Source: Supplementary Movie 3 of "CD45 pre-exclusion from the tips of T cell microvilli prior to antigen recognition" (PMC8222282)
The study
The authors use super-resolution imaging to map surface proteins on the microvilli (thin actin-based membrane projections) of lymphocytes, and live imaging to follow T cells mixed with antigen presenting cells.

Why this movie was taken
It belongs to the live-cell calcium experiments. CD4+ T cells from OTII-Rag2-/- mice, whose receptor is specific for ovalbumin, were loaded with the calcium indicator Fluo-4 AM (brighter when calcium rises). They were mixed 1:1 with C57BL/6J mouse B cells pulsed with OVA 323-339 peptide and labelled with Cell Tracker Orange. Panel A: 3D optical diffraction tomography (refractive index, label-free cell shape) overlaid with Fluo-4 (green). Panel B: Fluo-4 alone, a single z-plane, in grey. Panel C: numbered, coloured regions of interest marking the measured T cells (C label absent in the first frame). Panel D: mean Fluo-4 intensity of each region over time in seconds, with line colours matching the regions. Frames are about 11 s apart for 5 min, at 37 °C. Field of view 37 x 37 µm.

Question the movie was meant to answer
How does Fluo-4 signal in each T cell behave over time, and does it relate to whether and how the cell touches neighbouring cells?

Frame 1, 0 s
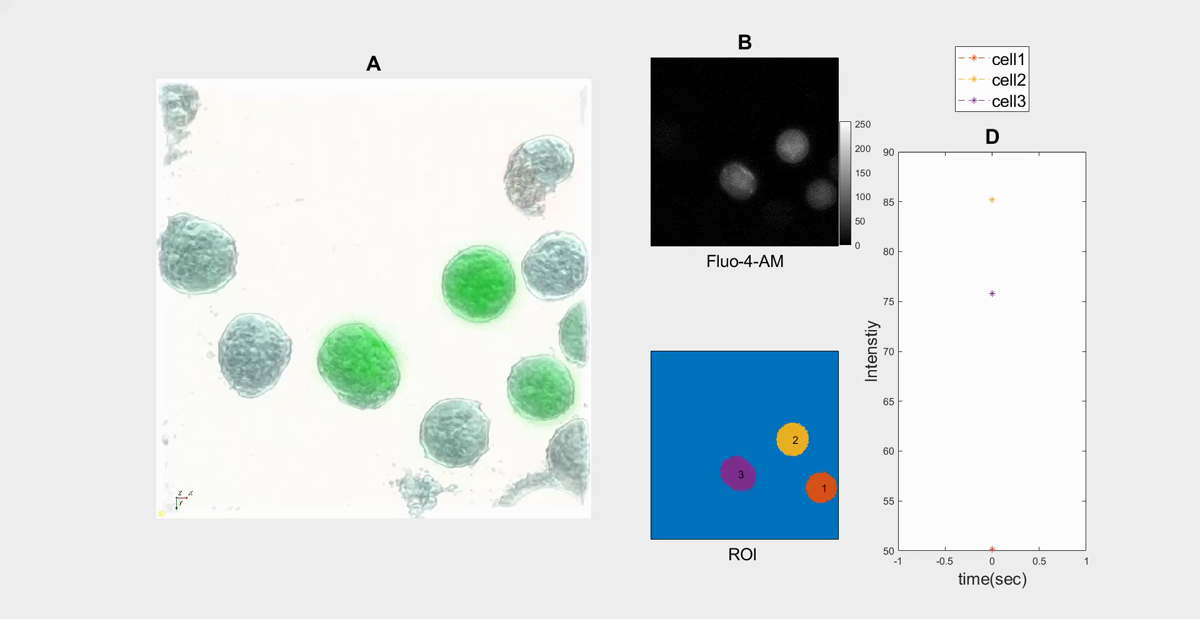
The system is a pair of immune cells testing each other for a match. OTII CD4+ T cells carry one receptor, specific for ovalbumin peptide 323-339 on MHC class II, which the pulsed B cells should display. A T cell probes a neighbour with actin-based microvilli, which bring receptors close to the other membrane. From other work, receptor engagement signals through Lck, ZAP-70 and LAT to PLCγ1; IP3 then empties the ER calcium store, and STIM1 opens Orai1 channels so calcium enters from outside. Fluo-4 reports that rise within seconds to minutes, so the experiment asks whether it follows contact.

At the start, the three measured T cells are rounded, with no obvious flattened synapse. Cell 3 is slightly oval and stands clear of its neighbours, while cell 2 sits very near a dim cell, probably a B cell, although Cell Tracker Orange is not shown to confirm this. Short surface points are visible on several cells, but individual microvilli are not resolved.

Mean Fluo-4 is about 85 in cell 2, 76 in cell 3 and 50 in cell 1. Fluo-4 is not ratiometric, so these differences may reflect dye loading or focus as much as calcium; each cell's change from its own baseline will be more informative.

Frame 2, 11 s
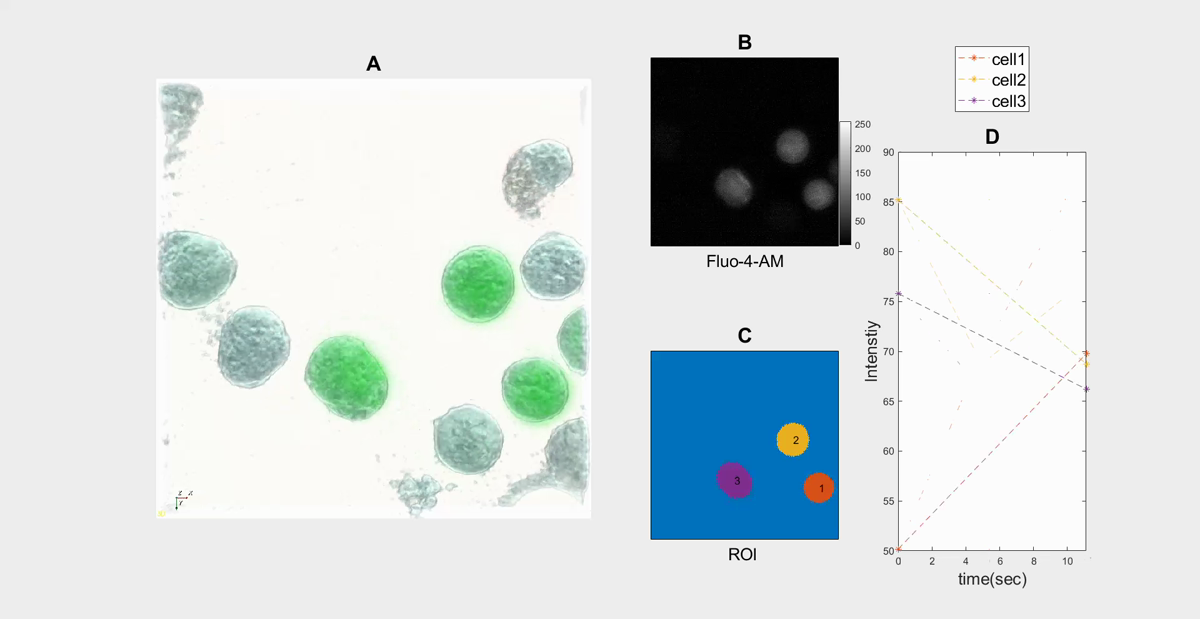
The three T cells change calcium signal in different directions, with no visible contact to explain it. Mean Fluo-4 in cell 1 climbs from about 50 to 70, while cell 2 falls from 85 to 69 and cell 3 from 76 to 66. Bleaching or a lamp change alone would not produce opposite changes. Cell 1 may be starting to release or admit calcium, but in a single z-plane a small vertical shift could mimic this, and two time points cannot separate them.

Cell 1 and the dim diagonal neighbour, which lies between cells 1 and 3, drift slightly closer, from about 2.1 to 1.6 µm. Long microvilli might bridge that distance, but none is seen doing so. Cell 3 closes by a similar amount on the dim cell on its other side, yet its signal drops. Cell 2 stays about 0.5 µm from its neighbour and dims too, so proximity alone is not raising calcium. All three keep their shape, with no flattened interface or spreading that would suggest a synapse.

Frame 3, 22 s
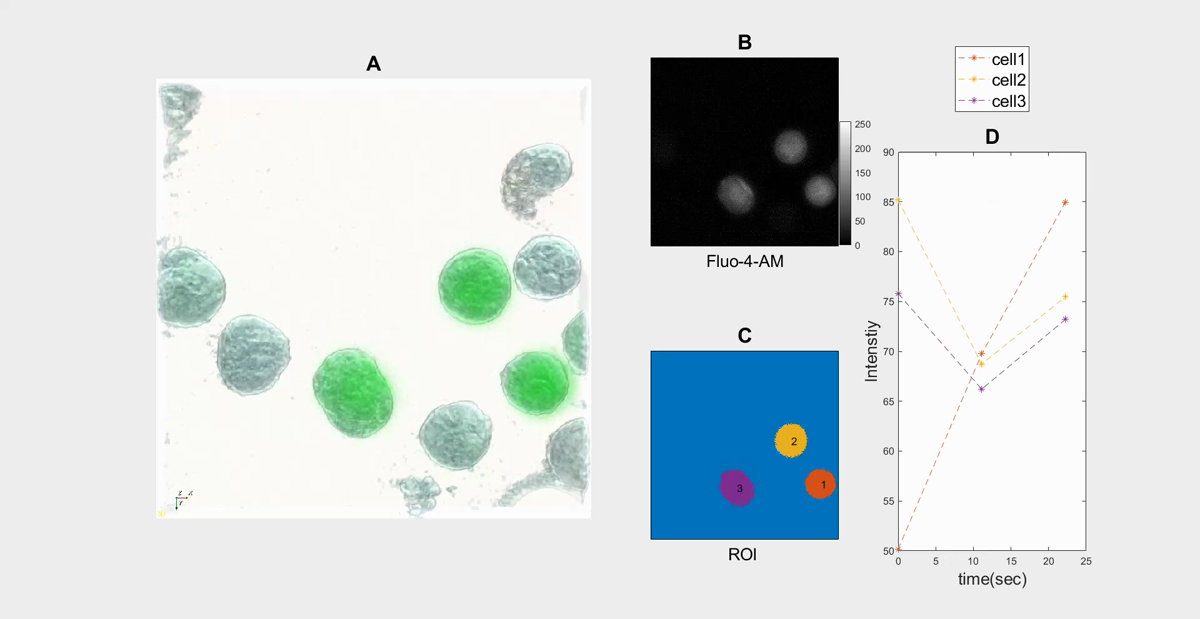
Cell 1 is probably raising its cytosolic calcium. Its mean Fluo-4 climbs for a second interval, from about 70 to 85, roughly 70% above its start. Cells 2 and 3 also brighten, to about 75 and 73, but only win back part of their earlier loss, so those swings look like baseline fluctuation or focus change. Some of cell 1's latest step may share that cause, but its sustained climb stands apart.

Contact with the diagonal neighbour is a less likely trigger, because the gap has widened again to about 2 µm. That cell also carries faint Fluo-4 above background, so it is more likely a weakly loaded or quiet T cell than a B cell. Cell 1 instead moves to within about 0.2 µm of a cell cut off by the field edge, close enough for unresolved microvilli to touch. This edge cell is Fluo-4-positive too, and so is probably another T cell, which should not present the peptide. Cell 1 remains round, with no visible synapse.

Cell 3 drifts about 1.4 µm away from its Fluo-4-negative neighbour and toward the diagonal cell, touching neither.

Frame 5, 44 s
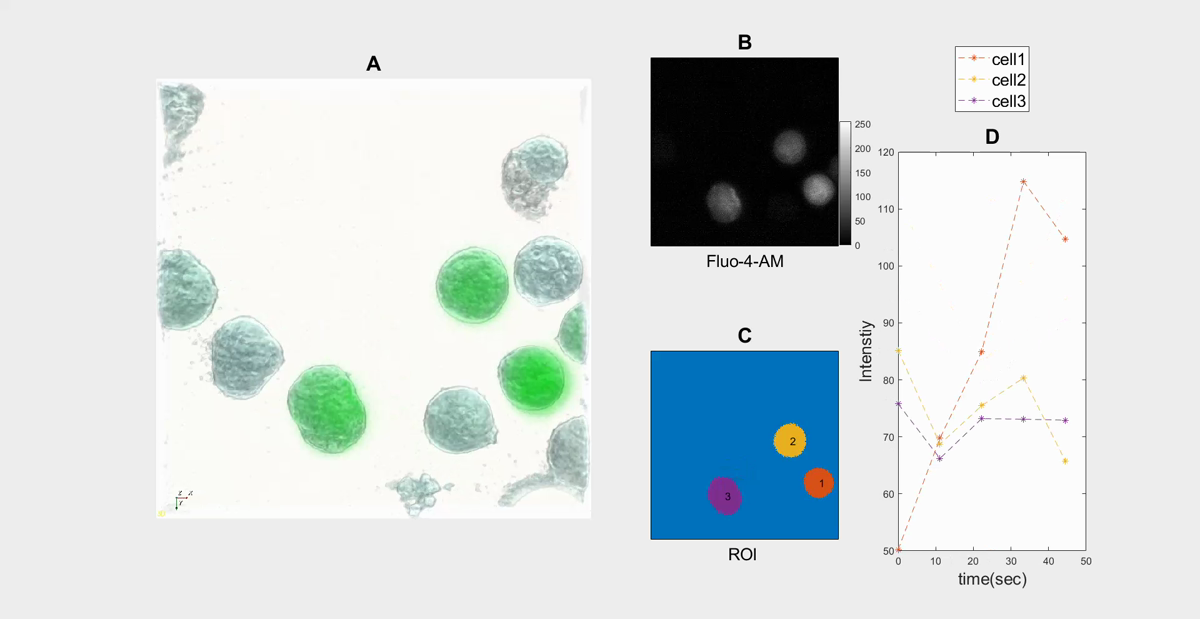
Cell 1 has most likely had a real calcium rise. Its mean Fluo-4 jumps from about 85 to 115 by 33 s, then eases to about 105, still roughly twice its start. Cell 3 holds near 73 throughout and cell 2 goes from 75 to 80 and back to 66, so a shared illumination change cannot explain cell 1; a focus shift now seems a weaker explanation. Such a rise probably combines ER release with Orai1 entry, though Fluo-4 cannot separate them, and one lower point does not establish decay.

The trigger is unresolved. Cell 1 stays round, and the steepest rise comes just after its close approach to the Fluo-4-positive edge cell, from which it now stands about 0.6 µm away. The diagonal neighbour raises a small point facing away from cell 1 and ends about 1.5 µm from it, without contact.

Cell 3 reverses course and moves about 2.7 µm back toward its Fluo-4-negative neighbour, leaving a gap of about 1.6 µm, with no calcium response. Cell 2 still lies within about 0.3 µm of its neighbour without a sustained rise, so nearness alone is not enough.

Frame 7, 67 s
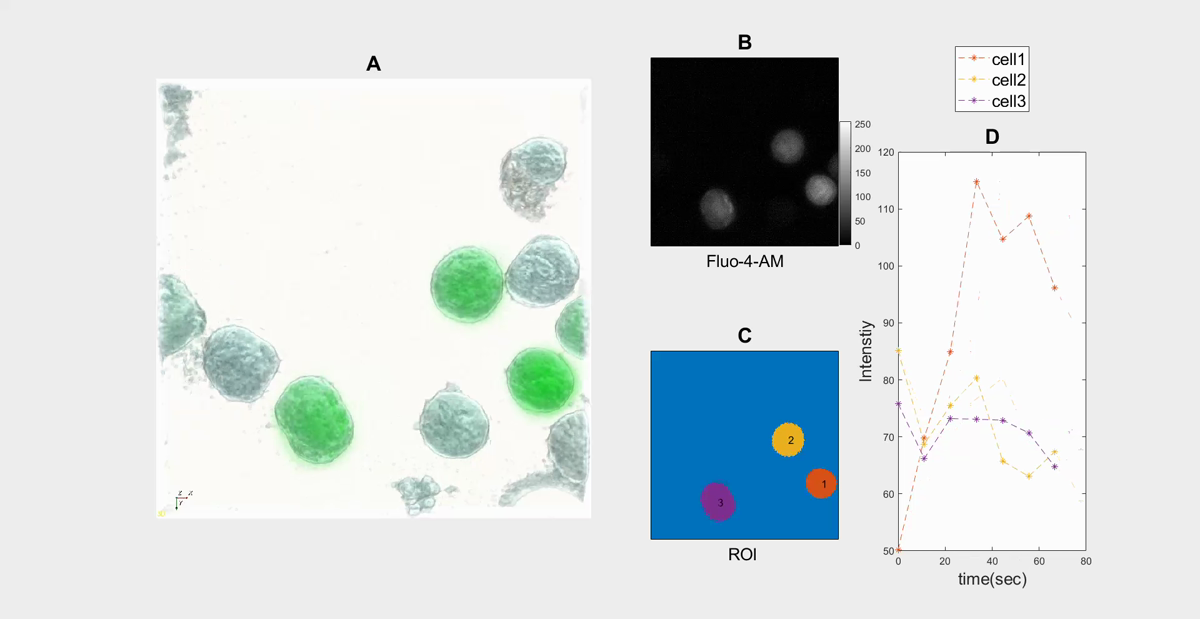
Cell 1's calcium response has passed its highest point so far and is partly receding. Its mean Fluo-4 recovers briefly to about 109, then falls to 96 by 67 s, still nearly twice its start. Pumps (SERCA, PMCA) may now be outpacing release and entry. Cell 3 also dims, from 73 to 65, so focus or bleaching could contribute, though cell 2 barely changes overall.

Cell 1 moves away from the diagonal neighbour, to nearly 3 µm, making sustained contact there unlikely. It lies about 0.7 µm from the Fluo-4-positive edge cell and from a second edge cell. The second cell has no Fluo-4, but its broad tapered process is unlike a rounded B cell, so its identity is unclear. No synapse is visible with either.

Cell 2 now touches its Fluo-4-negative neighbour, a probable B cell, through one or two fine points seen at both 56 and 67 s, yet its signal stays at 63–67. A narrow touch lasting at least 10 s brings no response here, perhaps through too few receptor–peptide encounters, though a delayed response remains possible. Cell 3 is still separated from its neighbour by about 1.2 µm.

The diagonal neighbour loses its earlier point and grows others elsewhere within about 20 s, suggesting active actin remodelling.

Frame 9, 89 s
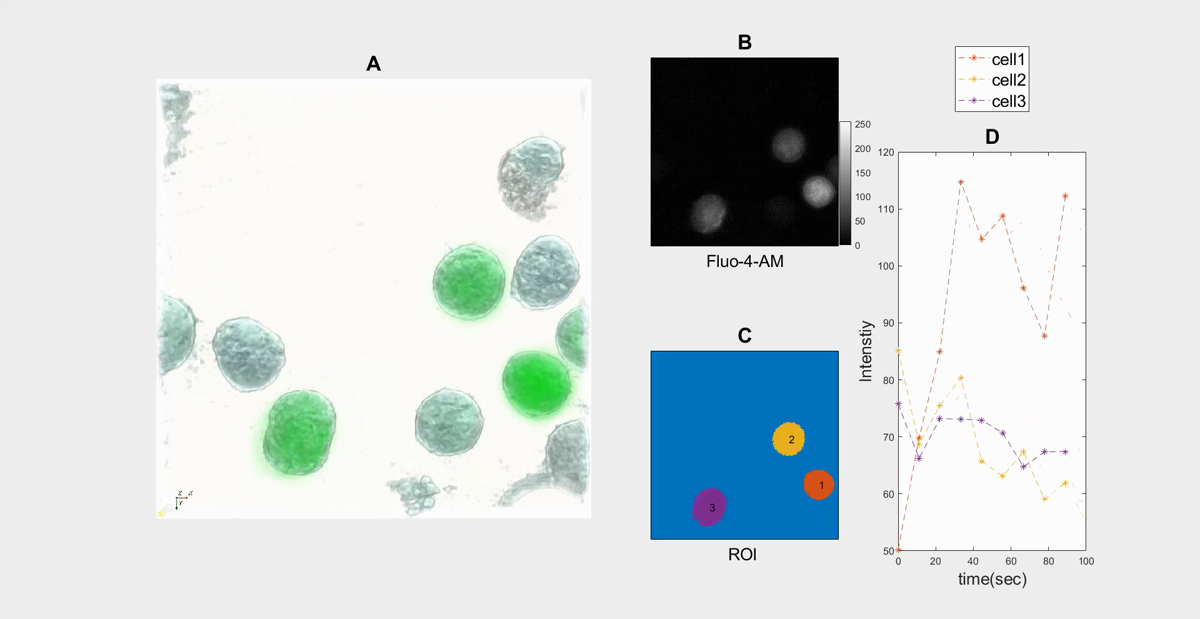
Cell 1 renews its calcium rise rather than settling back to baseline. Its mean Fluo-4 falls to about 88 at 78 s, then climbs to 112 within 11 s, close to its first peak, so the decline was a temporary trough. Cells 2 and 3 change by only a few units over that step, which argues against an illumination change, though a local focus shift remains possible. The rebound may be a second pulse of ER release on top of continuing Orai1 entry, but one cycle does not establish oscillation. Cell 1 stays round and comes within about 0.2 µm of the Fluo-4-positive edge cell.

The diagonal neighbour brightens in the same step, its faint Fluo-4 rising by more than half, and the Fluo-4-positive edge cell brightens too. The diagonal cell remains more than 2 µm from cell 1, so it may be having a small calcium rise of its own, which fits a T cell better than a B cell.

Cell 2 separates from its neighbour without responding: a gap of about 0.3 µm opens, and its signal ends near 62. Its touch did not mature into a synapse or give a delayed rise so far.

Cell 3 turns and reshapes its waist, probably through cortical actomyosin, about 1 µm from its neighbour; its calcium stays flat near 67, so this remodelling does not need a detectable rise.

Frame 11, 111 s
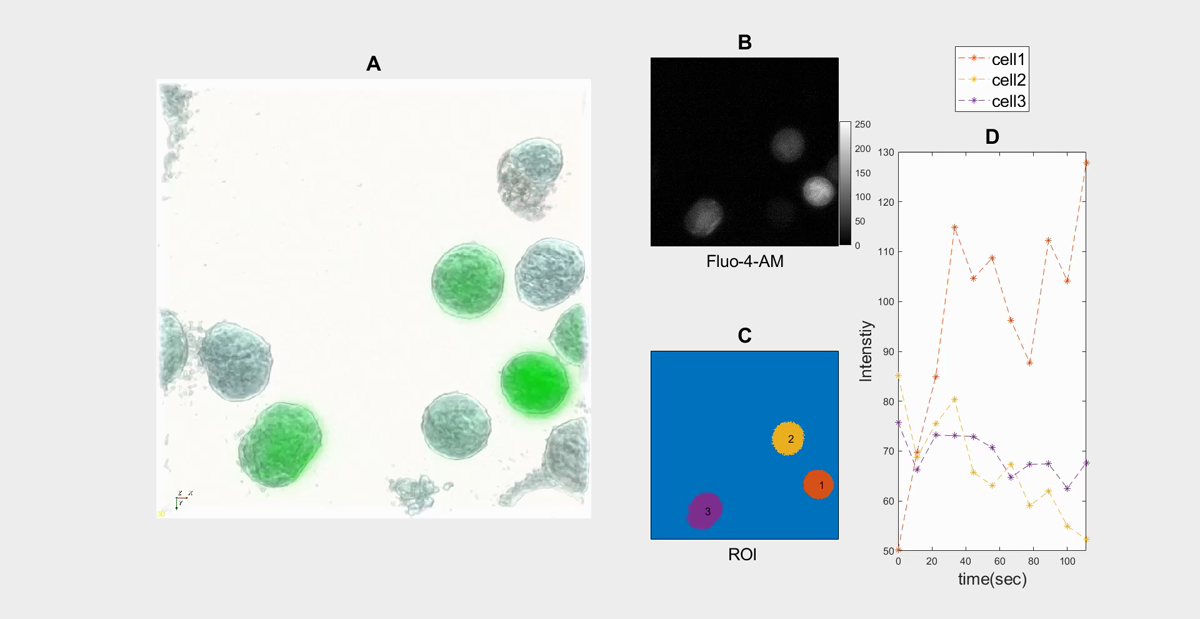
Cell 1 holds its calcium high and reaches its brightest point so far. Its mean Fluo-4 dips to 104 at 100 s, then reaches 128, about 2.5 times its start. Cell 3, some 20 µm away, dips and recovers in the same steps by about 5 units, so part of each swing is probably optical and need not be a pulse of ER release; the high average is cell 1's own and fits continuing Orai1 entry. Cell 1 stays round and about 2 µm from the diagonal neighbour, which keeps its modest brightening. At 111 s the Fluo-4-positive edge cell raises a pointed projection from its side and its outline meets cell 1's, without a flattened interface.

Cell 2 drops steadily from 62 to 52 as its gap to the neighbour widens to about 0.8 µm. It may be relaxing from raised calcium; uniform bleaching would not explain why it loses about 40% overall and cell 3 only 11%.

Cell 3 moves about 2 µm and elongates, keeping a gap of about 1.2 µm from its neighbour; its calcium stays near baseline (62–68). One side of it carries little Fluo-4 even when it hardly moves between frames, so this is probably a thin or out-of-plane part of the cell and not polarised calcium.

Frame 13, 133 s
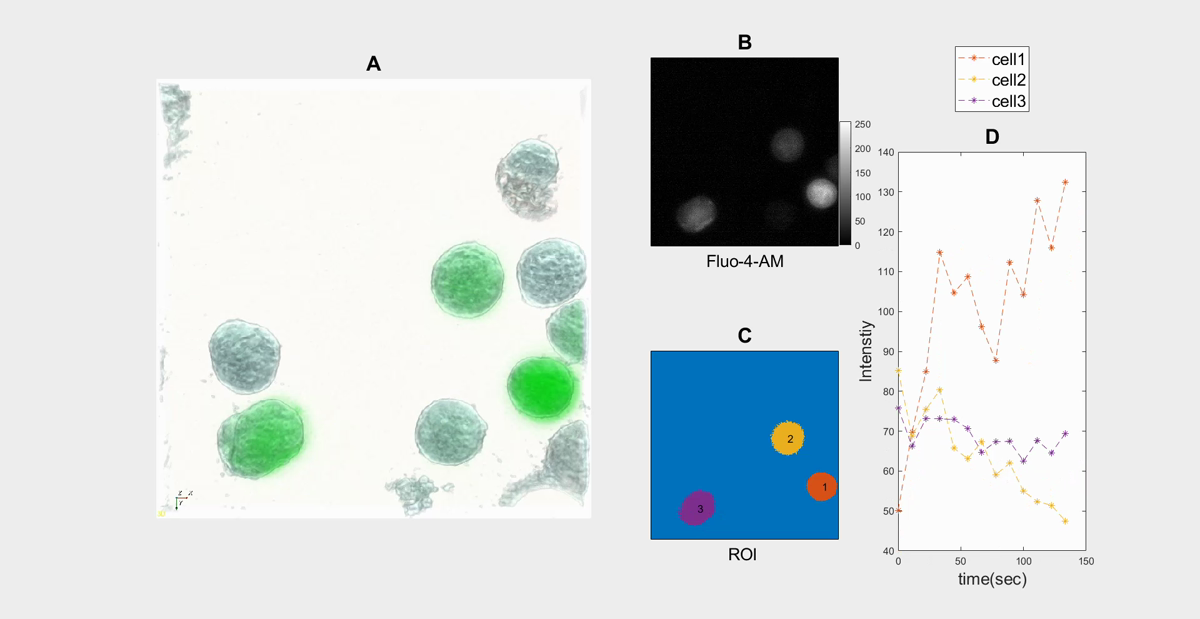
Cell 1 holds its calcium on a rising plateau: its mean Fluo-4 dips to 116, then reaches 132, more than 2.5 times its start. Cell 3 again moves in the same direction at each step, by smaller amounts, so focus or illumination probably contributes to the swings. The upward trend is cell 1's own and fits continuing Orai1 entry.

The diagonal neighbour is now an unlikely partner, as its gap widens to about 2.7 µm. Cell 1 shifts toward the field edge, and at 133 s fine material bridges it to the Fluo-4-positive edge cell, possibly microvilli of either cell. If that is a T cell, it should not present peptide on MHC class II. The edge cell with the tapered process is about 0.7 µm away, but no synapse is visible.

Cell 2's former partner, the probable B cell, has swung away from it and at 133 s meets the Fluo-4-positive edge cell. This is a candidate T–B contact, and the edge cell shows no brightening as it forms.

Cell 2 continues down to 47. Cell 3 moves nearly 2 µm and comes within about 0.6 µm of its Fluo-4-negative neighbour without clear contact, its calcium still near 69. Movement and proximity still bring no sustained rise.

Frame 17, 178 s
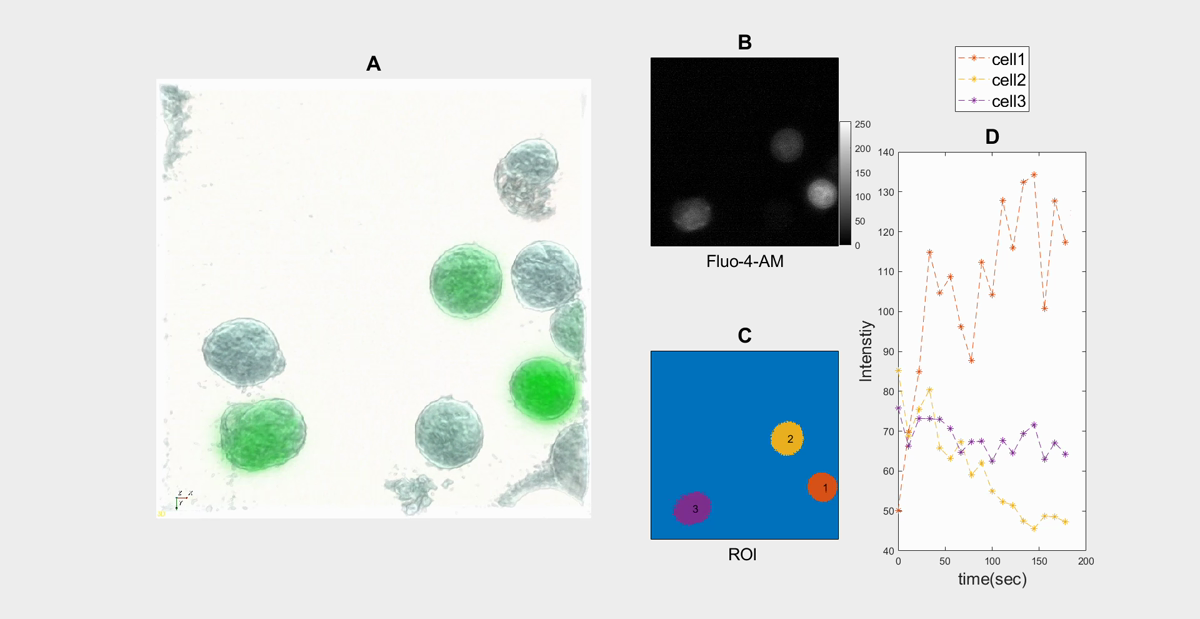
Cell 1 keeps its calcium raised, but its upward trend has stalled. Mean Fluo-4 peaks near 134 at 144 s, drops to about 101, rebounds to 128 and ends near 118, still over twice its start. Continuing Orai1 entry balanced by SERCA and PMCA pumping is the likeliest support for the level. Cell 3 follows each swing more weakly while cell 2 does not, so uniform lamp flicker is unlikely but small focus shifts may produce much of the swinging. The gap to the diagonal neighbour stays near 2.5–3 µm, and that cell's modest Fluo-4 brightening ends by 156 s.

The clearest candidate T–B contact of the movie so far lies elsewhere: the probable B cell presses against the Fluo-4-positive edge cell along roughly 2–3 µm between 156 and 178 s. The edge cell dims by about a third instead of brightening, so this contact gives no detectable calcium rise, although the cell is cut by the field edge and its antigen-presenting partner is unconfirmed.

Cell 2 stops declining and levels off near 47, perhaps at its resting calcium. It stays about 0.7 µm from that same probable B cell.

Cell 3 barely moves and remains elongated, while its gap to its Fluo-4-negative neighbour widens to about 1.2 µm; its signal ends near 64. The neighbour elongates and forms a blunt bulge, probably cortical remodelling, without contacting cell 3.

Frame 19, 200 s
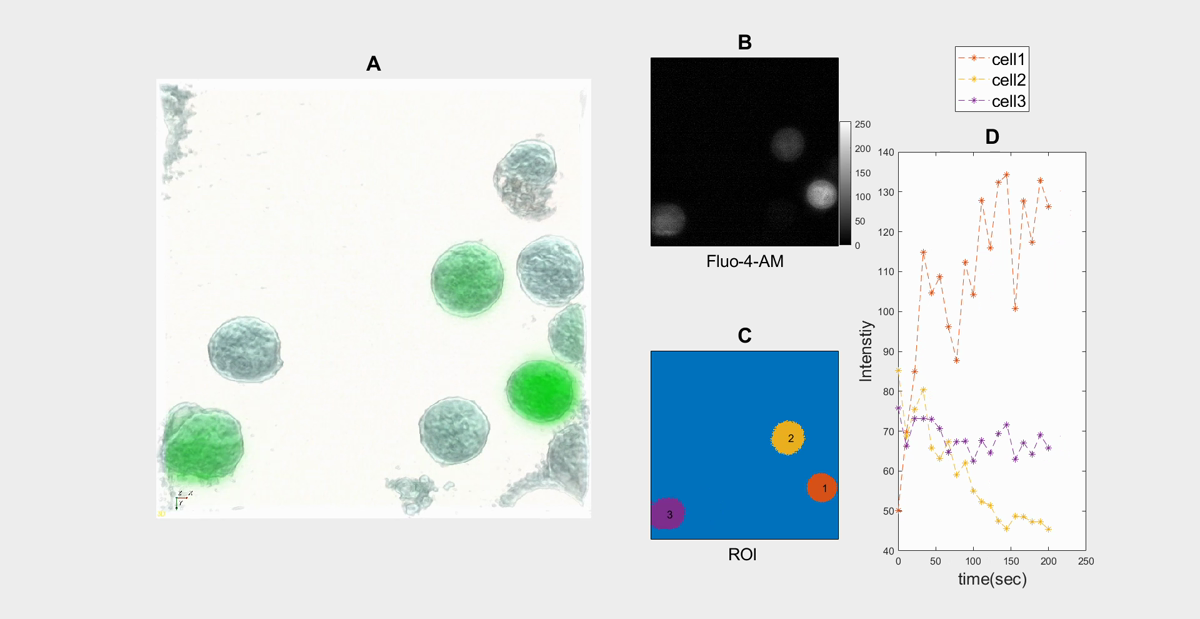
Cell 3 moves quickly without a calcium rise. It travels about 5 µm in 22 s while the other cells barely move, so stage drift is excluded. Roughly 14 µm/min is close to the average above 10 µm/min of T cells in lymph nodes (PMC4865483), so actomyosin-driven crawling is plausible, but local flow or a push could also carry it. The lobe with little Fluo-4, present for over a minute, now stands out on its side as a probable thin or out-of-plane protrusion. Its signal stays at 64–69, and its gap to the Fluo-4-negative neighbour widens to about 2.5 µm, ending that encounter without a response. The neighbour reduces its blunt bulge to a small point and rounds up.

Cell 1 regains its plateau, reaching 133 and then 126, consistent with sustained Orai1 entry; cell 3 swings in step, so the peak itself carries little meaning. The diagonal neighbour drifts back to about 2 µm, without contact. Cell 1's outline meets the Fluo-4-positive edge cell at 189 s, but no synapse shows.

The probable B cell still touches that edge cell, along a shrinking stretch of about 1 µm by 200 s, and the edge cell stays dim.

Cell 2 stays apart from its neighbour and near 46, consistent with a resting level.

